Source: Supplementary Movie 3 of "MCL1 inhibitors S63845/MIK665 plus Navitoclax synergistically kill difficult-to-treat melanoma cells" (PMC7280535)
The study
The authors block pro-survival BCL2 family proteins in melanoma cell lines and patient-derived lines, with small molecules or genetic knockdown, alone and in combination, and test the effect on the cells.

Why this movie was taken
It is part of the IncuCyte live imaging of apoptosis and proliferation. Melanoma cells in a 96-well plate receive S63845 (MCL1 inhibitor) plus A-1331852 (BCLXL inhibitor); the methods give 0.625 µM for these assays. The line is probably SK-MEL-28, named for companion Movies 1 (DMSO) and 2 (S63845 plus ABT-263), but this caption does not name it. Grey is phase contrast; green is the Caspase 3/7 reagent, added with the drugs, which reports active caspase 3/7, an apoptosis readout. Single panel, one image every 4 h, clock from 0 to 48 h. Scale bar 400 µm; field 1.31 x 0.85 mm.

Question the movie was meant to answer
Do caspase 3/7 signal and cell coverage change over two days with both drugs present, and if so, how?

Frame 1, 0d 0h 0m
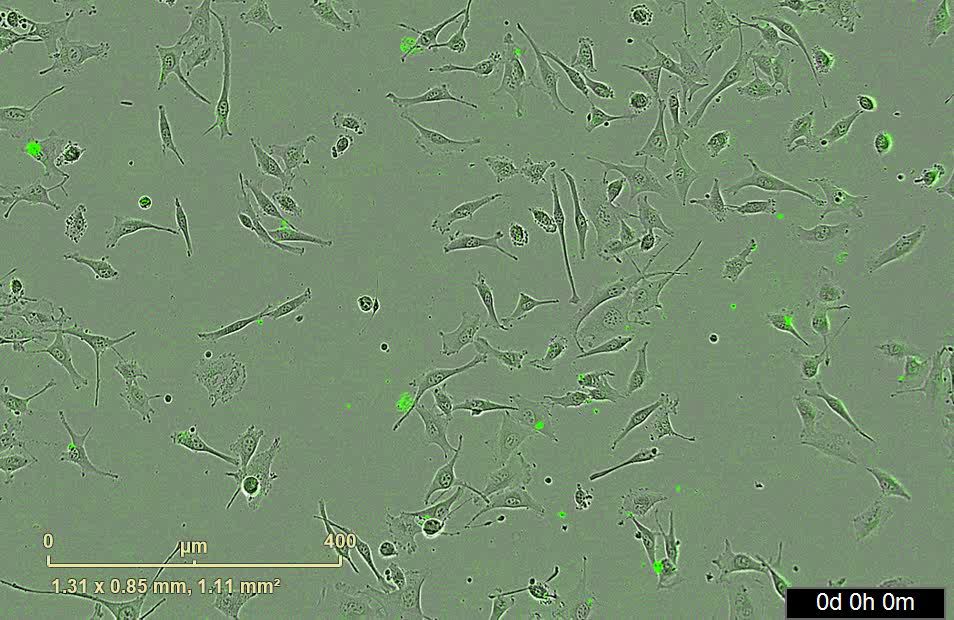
These melanoma cells are alive and adherent at the start, with their survival set by a balance among BCL2 family proteins on the mitochondrial outer membrane. From other work, MCL1 and BCLXL hold BAX, BAK and BH3-only activators such as BIM in check, and each can often cover for loss of the other. S63845 and A-1331852 occupy the BH3-binding grooves of MCL1 and BCLXL, so the experiment asks whether removing both guards at once frees BAX and BAK to permeabilise mitochondria. Released cytochrome c would then activate caspase 9, which cleaves and activates caspases 3 and 7, the step the reagent reports.

Most cells are still firmly attached: they are spindle-shaped, polygonal or branched, with long processes and, in the flatter ones, visible nuclei and nucleoli. They cover only part of the well, leaving room to divide and spread. Executioner caspase activity is low across the population, with reporter signal limited to a few rounded cells, small spots and diffuse patches beside intact cells. These are probably background deaths and debris from culture or plating rather than a drug response, as the drugs have only just been added. Other rounded cells lack clear signal and could be mitotic, loosely attached or dying.

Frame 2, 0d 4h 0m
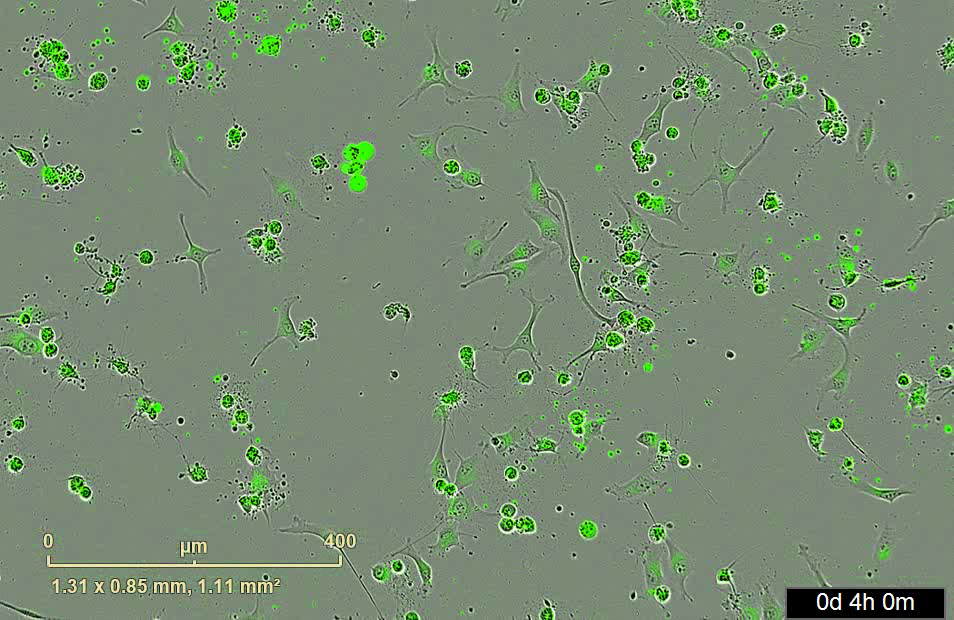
Executioner caspases have switched on across much of the population within four hours, and the cells are being dismantled. Of roughly 130 spread cells at the start, about 50 remain attached. Many others are now shrunken, rounded and strongly caspase 3/7-positive. Some are ringed by blebs and fragments resembling apoptotic bodies, with thin retraction fibres left where they were attached. Caspase cleavage of cytoskeletal and adhesion proteins, plus ROCK1-driven contraction, would explain this collapse.

Such speed suggests the machinery was already in place, with BAX and BAK held by MCL1 and BCLXL and released without new gene expression. In other melanoma lines, S63845 plus ABT-263 or ABT-737 depolarised mitochondria in 50–70% of cells by 4 h (PMC10970841). BIM may help but need not be essential: in HCT116 cells, losing both guards activates BAX and BAK without BID, BIM or PUMA (PMC5143395). The DMSO companion shows no such collapse at 4 h, which supports a drug effect.

Cells are not synchronous. Many still-spread cells carry a weak, diffuse signal around the nucleus. Healthy spread cells in the DMSO companion show a similar haze at this time, so it is mostly reagent background rather than evidence of early caspase activity. The cells that remain spread probably differ from the dead ones in BCL2 family levels.

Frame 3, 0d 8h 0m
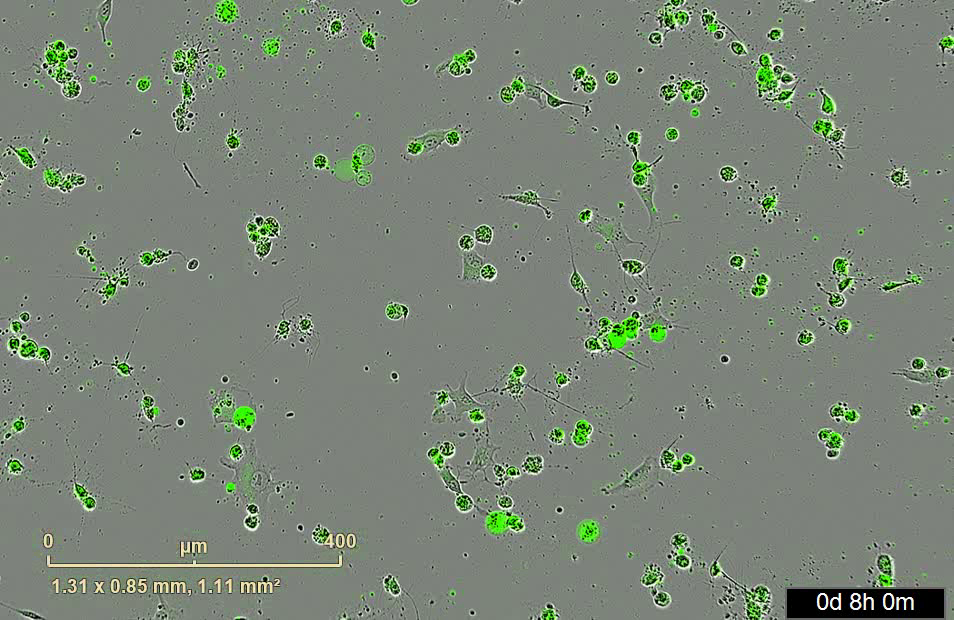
Apoptosis has now spread to most of the cells that were still attached at 4 h, so their survival was mostly a delay rather than stable resistance. Roughly 15–20 flattened or elongated cells remain, against about 50 at 4 h. In the central group, most spread or elongated cells have given way to rounded, blebbed caspase 3/7-positive bodies, a few still tethered by thin processes. Cells with weak perinuclear signal at 4 h and nearly signal-free branched cells have both gone, so that haze did not mark the cells about to die. In the DMSO companion the same haze fades between 4 and 12 h while the cells stay spread. The lag probably reflects how long each cell took to reach the BAX/BAK threshold.

Earlier casualties seem to be entering secondary necrosis: one intensely positive cluster has become dim, swollen ghosts, probably as its membranes failed and reporter-bound DNA leaked or degraded. Fading signal there means late death, not recovery. Swollen, smooth, bright bodies elsewhere may be at an earlier step. There is no clear regrowth into the vacated space.

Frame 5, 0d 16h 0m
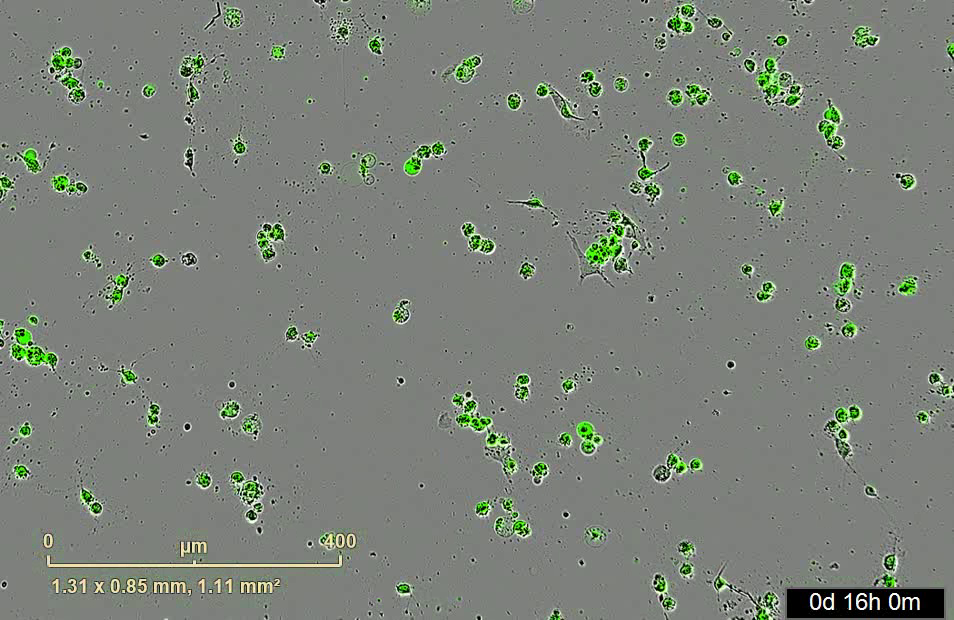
The last attached cells are now nearly all gone, and the population is shifting from starting apoptosis to finishing it. Most flat cells left at 8 h, including the large one beside a trio of dead cells, had contracted into rounded bodies by 12 h. Some of these carry only weak caspase 3/7 signal, so signal strength alone understates death.

The smooth, swollen, strongly positive bodies have mostly become pale ghosts with small residual cores, supporting the earlier guess that swelling precedes membrane failure. New swollen bodies have appeared by 16 h among cells that were compact and blebbed at 12 h, so each corpse reaches secondary necrosis on its own schedule. In other work, apoptotic cells that are not scavenged progress to this lytic phase, which caspase 3 can drive by cleaving gasdermin E (PMC5216131). No phagocytes are visible here, and gasdermin E is not reported.

A few cells persist. Above the central group, a spread, signal-poor cell has stayed attached since 8 h between two positive bodies. In the central group another spread cell with pointed processes lies under a clump of positive bodies. The clump has moved more than 100 µm since 8 h, probably dragged by contracting or migrating neighbours; engulfment cannot be judged. No regrowth is evident.

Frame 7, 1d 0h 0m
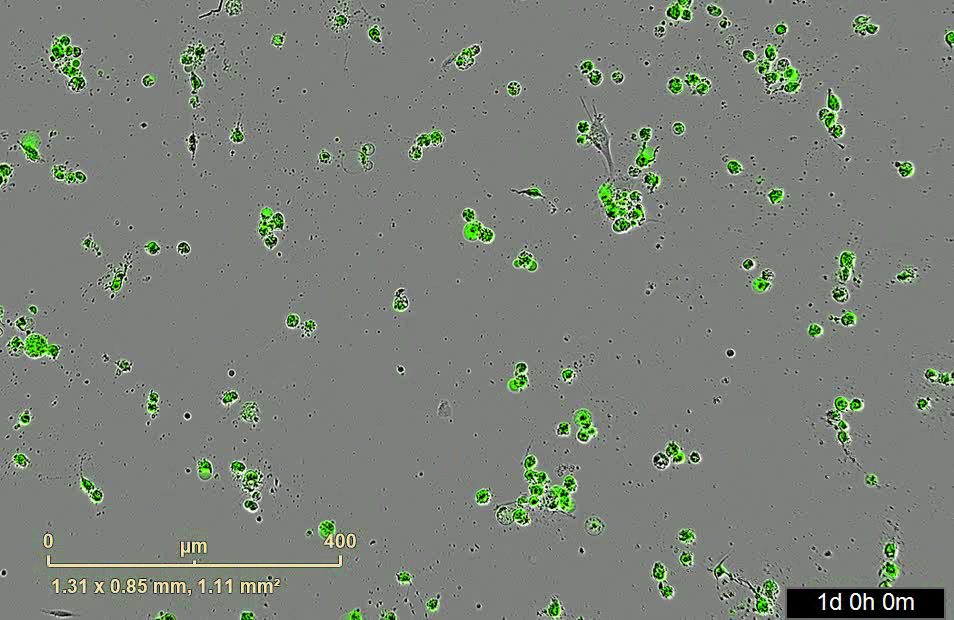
A few melanoma cells are still alive and moving, while the surrounding corpses progress through secondary necrosis. Above the central group, a spread cell with long, pointed processes and little caspase 3/7 signal is present at 24 h. It is most likely the spread cell that lay between two positive bodies from 8 to 16 h. By 20 h a flat cell and two positive bodies had shifted together by roughly 50–70 µm, while a separate process still protruded from the central clump.

The central clump has shifted again, by about 40 µm, and a lower clump has travelled roughly 130 µm, joining nearby corpses. Isolated corpses barely moved and thin processes protrude from beneath the lower clump, so migrating survivors are probably dragging adherent bodies. Survivors might be protected by BCL2 or carry too little BH3-only protein, BAX or BAK; the movie cannot distinguish these.

Elsewhere, compact bodies have newly ballooned, while earlier swollen ones have dimmed. One persistent spindle, attached near the central group since 8 h, stays nearly fixed with caspase signal, so it may be a dying remnant rather than a survivor. Coverage remains minimal, without evident regrowth.

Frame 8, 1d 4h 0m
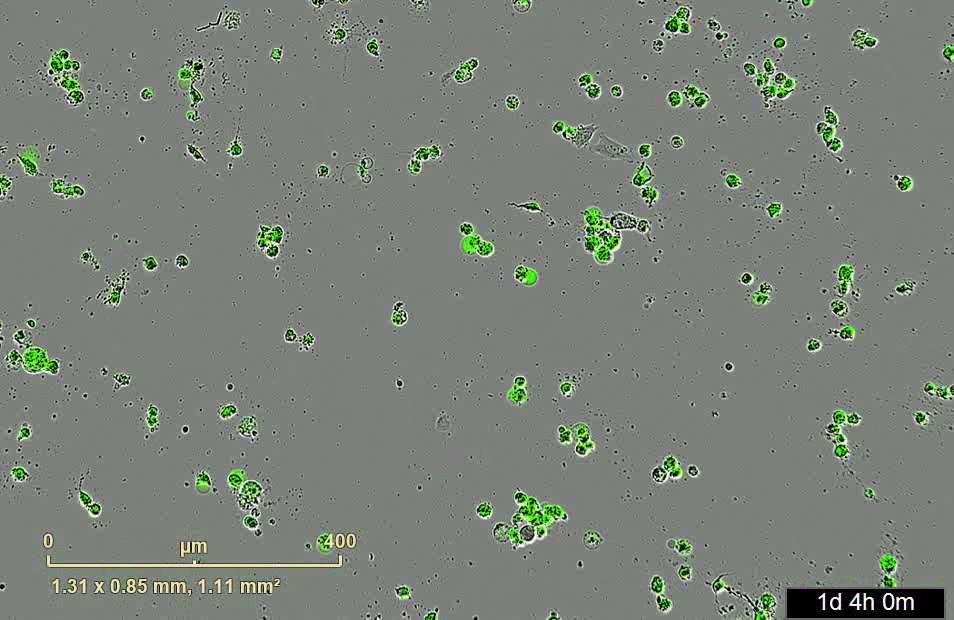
At least two melanoma cells are still alive and moving with both drugs present. Two spread, nearly caspase 3/7-negative cells now lie side by side where one long-pointed cell was at 24 h. They could be daughters of a division, or a second survivor may have crawled out from the clump; no mitosis was caught. The two positive bodies beside the original cell moved about 35 µm with the left-hand cell, supporting dragging by live cells.

A granular, signal-poor cell has also emerged at the edge of the central clump, so more than one cell probably outlasted the first wave. The lower clump has pulled together and lost its thin processes, and a smooth, rounded, signal-poor body has appeared in it. That could be a survivor rounding to divide or to die.

Among the corpses, one trio has become a compact body beside a large, smooth, positive balloon, continuing asynchronous secondary necrosis. Coverage remains minimal.

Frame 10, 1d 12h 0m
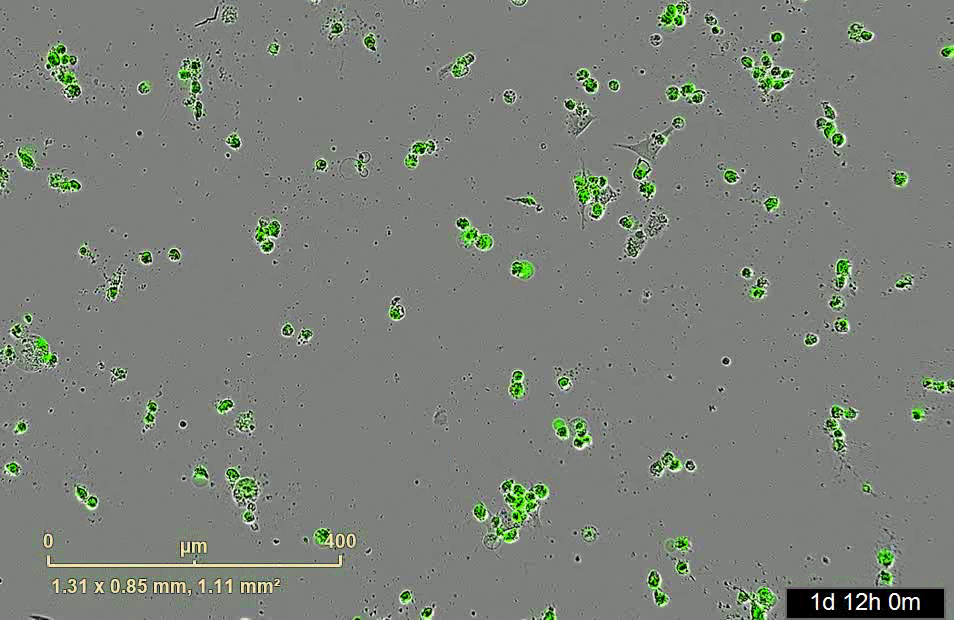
The small surviving fraction of melanoma cells is still motile, so low caspase 3/7 signal here marks live cells rather than late corpses. The two neighbouring spread cells have separated. The right-hand one has crawled about 50 µm to the positive bodies beyond and drawn out long, pointed processes.

The granular cell left the central clump by 32 h. Where it was a single large outline, two smaller granular, signal-poor cells now lie together. This could be a division, though no mitosis was caught, or two overlapping cells coming apart. The clump moved the opposite way and now has long, thin processes, so another survivor probably lies beneath it.

The lower clump has thin processes again and its smooth, rounded body is no longer evident, which would fit re-spreading but does not prove it.

Among the dead, a large caspase-positive balloon at the left edge kept its signal to 32 h, then became a pale granular ghost, probably as its membrane ruptured. Coverage remains minimal.

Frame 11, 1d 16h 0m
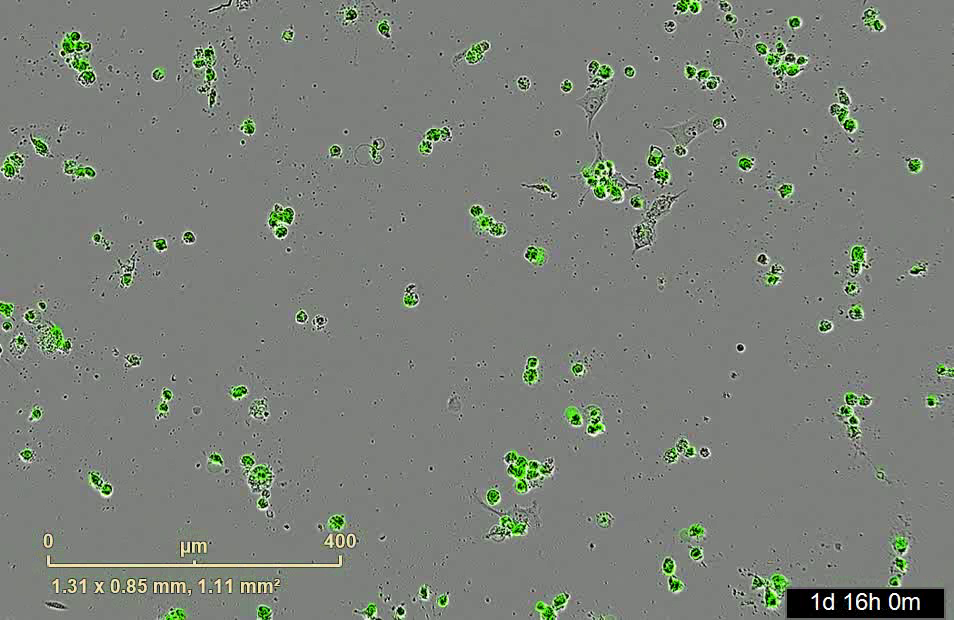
The surviving melanoma cells are re-spreading, so some have kept working adhesion and cytoskeleton 40 h into exposure to both drugs. The two granular cells beside the central clump have flattened, still touching, and sent out pointed processes. This shows both were alive rather than dying; post-mitotic daughters re-spreading would fit, but does not prove division. One has a faint caspase 3/7 signal, which could be low activity or overlying debris.

The neighbouring pair has also stayed spread, and the right-hand cell, now broad and flat, has moved about 40 µm relative to stationary corpses. The lower clump has split in two, exposing a flat cell with long processes under one part. This supports the earlier guess that survivors there were pulling corpses around.

Among the dead, a smooth positive balloon has become dimmer and granular, consistent with membrane failure. The fixed spindle has dimmed to about half its caspase signal without moving, favouring a dead remnant, but it remains positive. Spreading slightly raises local coverage, but population regrowth is not evident.

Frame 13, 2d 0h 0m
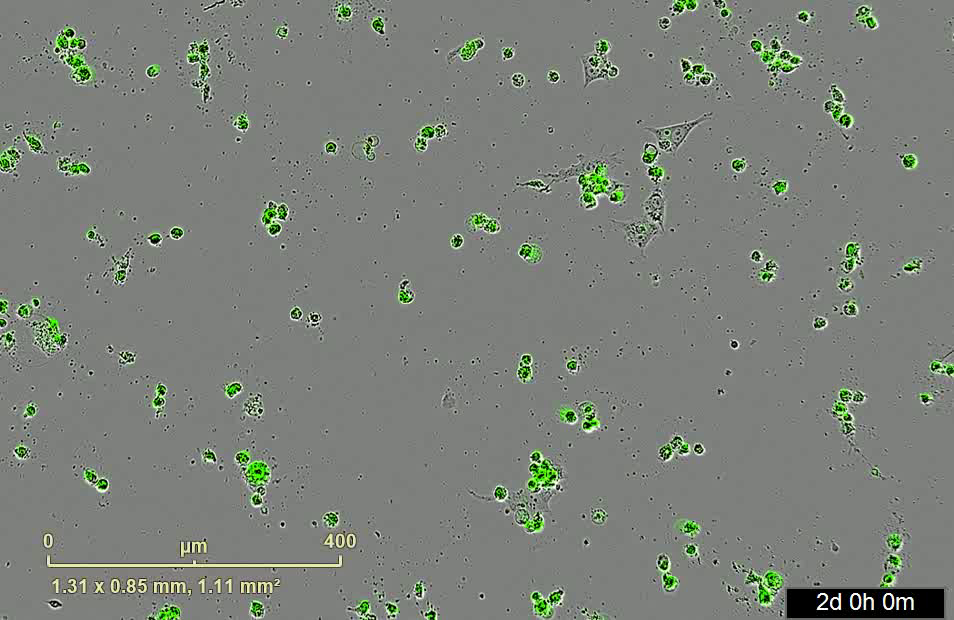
A small surviving fraction, about six or seven of roughly 130 starting melanoma cells, remains adherent and in part motile after 48 h with both drugs, but it has not rebuilt the population. The upper-left survivor has pulled in its long tail and shifted about 45 µm into a neighbouring group of corpses, some of which have moved with it. Its right-hand neighbour is flat, with a long process and visible nuclei or nucleoli. The two granular cells have broadened while still touching, and a survivor beneath the central clump has spread a ragged sheet and a process toward the fixed spindle. In the lower group, a corpse moved about 20 µm toward the flat cell, again suggesting traction.

One granular corpse left of the lower group became intensely caspase 3/7-positive between 44 and 48 h. Late membrane failure may have let more reporter reach its DNA, so late brightening need not mean a newly dying cell.

Overall, caspase-positive area was already greatest at 4 h and then declined as corpses faded, while coverage collapsed mostly within 8–12 h. The survivors may sit below the BAX/BAK threshold. Reliance on BCL2 or BCLW alone is a less likely explanation, because a few spread cells also persist in the S63845 plus ABT-263 companion, where ABT-263 targets those guards as well as BCLXL. No mitosis was caught, so proliferative capacity is unproven.

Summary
Melanoma cells survive while pro-survival BCL2 proteins restrain BAX and BAK. From other work, blocking MCL1 and BCLXL together can free them to permeabilise mitochondria, release cytochrome c and activate caspases 9, 3 and 7; the movie reports only the last step.

At 0 h most cells were spread, with little caspase signal. By 4 h many were caspase 3/7-positive, rounded and blebbing, and attached cells had fallen from roughly 130 to 50. By 8 h death had reached most of the rest, and by 12–16 h few flat cells remained. The unequal delays probably reflect cell-to-cell differences in distance from the BAX/BAK threshold.

Corpses then followed an unsynchronised course: some ballooned and dimmed into pale ghosts, probably through secondary necrosis without phagocytes to clear them. From 20–24 h a few signal-poor cells were clearly alive, crawling and later re-spreading. At 48 h they remained attached, but the population had not regrown.

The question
Yes, both change. Caspase-positive area rises from about 0.4% of the field at 0 h to a peak of about 6% at 4 h, then declines to about 3% by 48 h as corpses fade. Coverage falls from a well-populated field at 0 h to a few flat cells by 12–16 h and stays minimal, with slight local re-spreading.

The movie answers the descriptive question clearly. The DMSO companion supports a drug effect: its cells stay spread, keep strong caspase signal rare and fill much of the field by 48 h. A weak perinuclear haze at 4 h appears there too, so it is not a sign of impending death. With no single-drug movie, the need for both drugs is untested here, and each condition shows one field. Any effect on division cannot be separated from death.

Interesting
1. A few cells outlast both drugs. At 36–48 h they move and spread with little caspase signal, so I am confident they are alive; why is unknown. One can be followed with fair confidence from 8 h to beyond 24 h. A few spread cells also persist with S63845 plus ABT-263, which targets BCL2 and BCLW as well as BCLXL, so those guards alone are a less likely explanation; low BH3-only protein, BAX or BAK, or incomplete inhibition, remain possible. Washout, regrowth and rechallenge, with BH3 profiling, would separate stable resistance from chance survival.

2. Survivors probably drag corpses. Clumps shifted more than 100 µm while isolated bodies barely moved, two bodies travelled with one spread cell, and live cells later emerged beneath or beside clumps. I am fairly sure of traction, but cannot judge engulfment. Labelled live cells, minute-scale imaging and myosin inhibition would test this.

3. Caspase signal is not a simple death count. Corpses balloon and fade, and one granular corpse brightened strongly by 48 h. Changes in membrane integrity and reporter access to DNA are plausible, with moderate confidence. Adding a membrane-impermeant DNA dye would time rupture; a caspase inhibitor would test whether late brightening needs continuing activity.

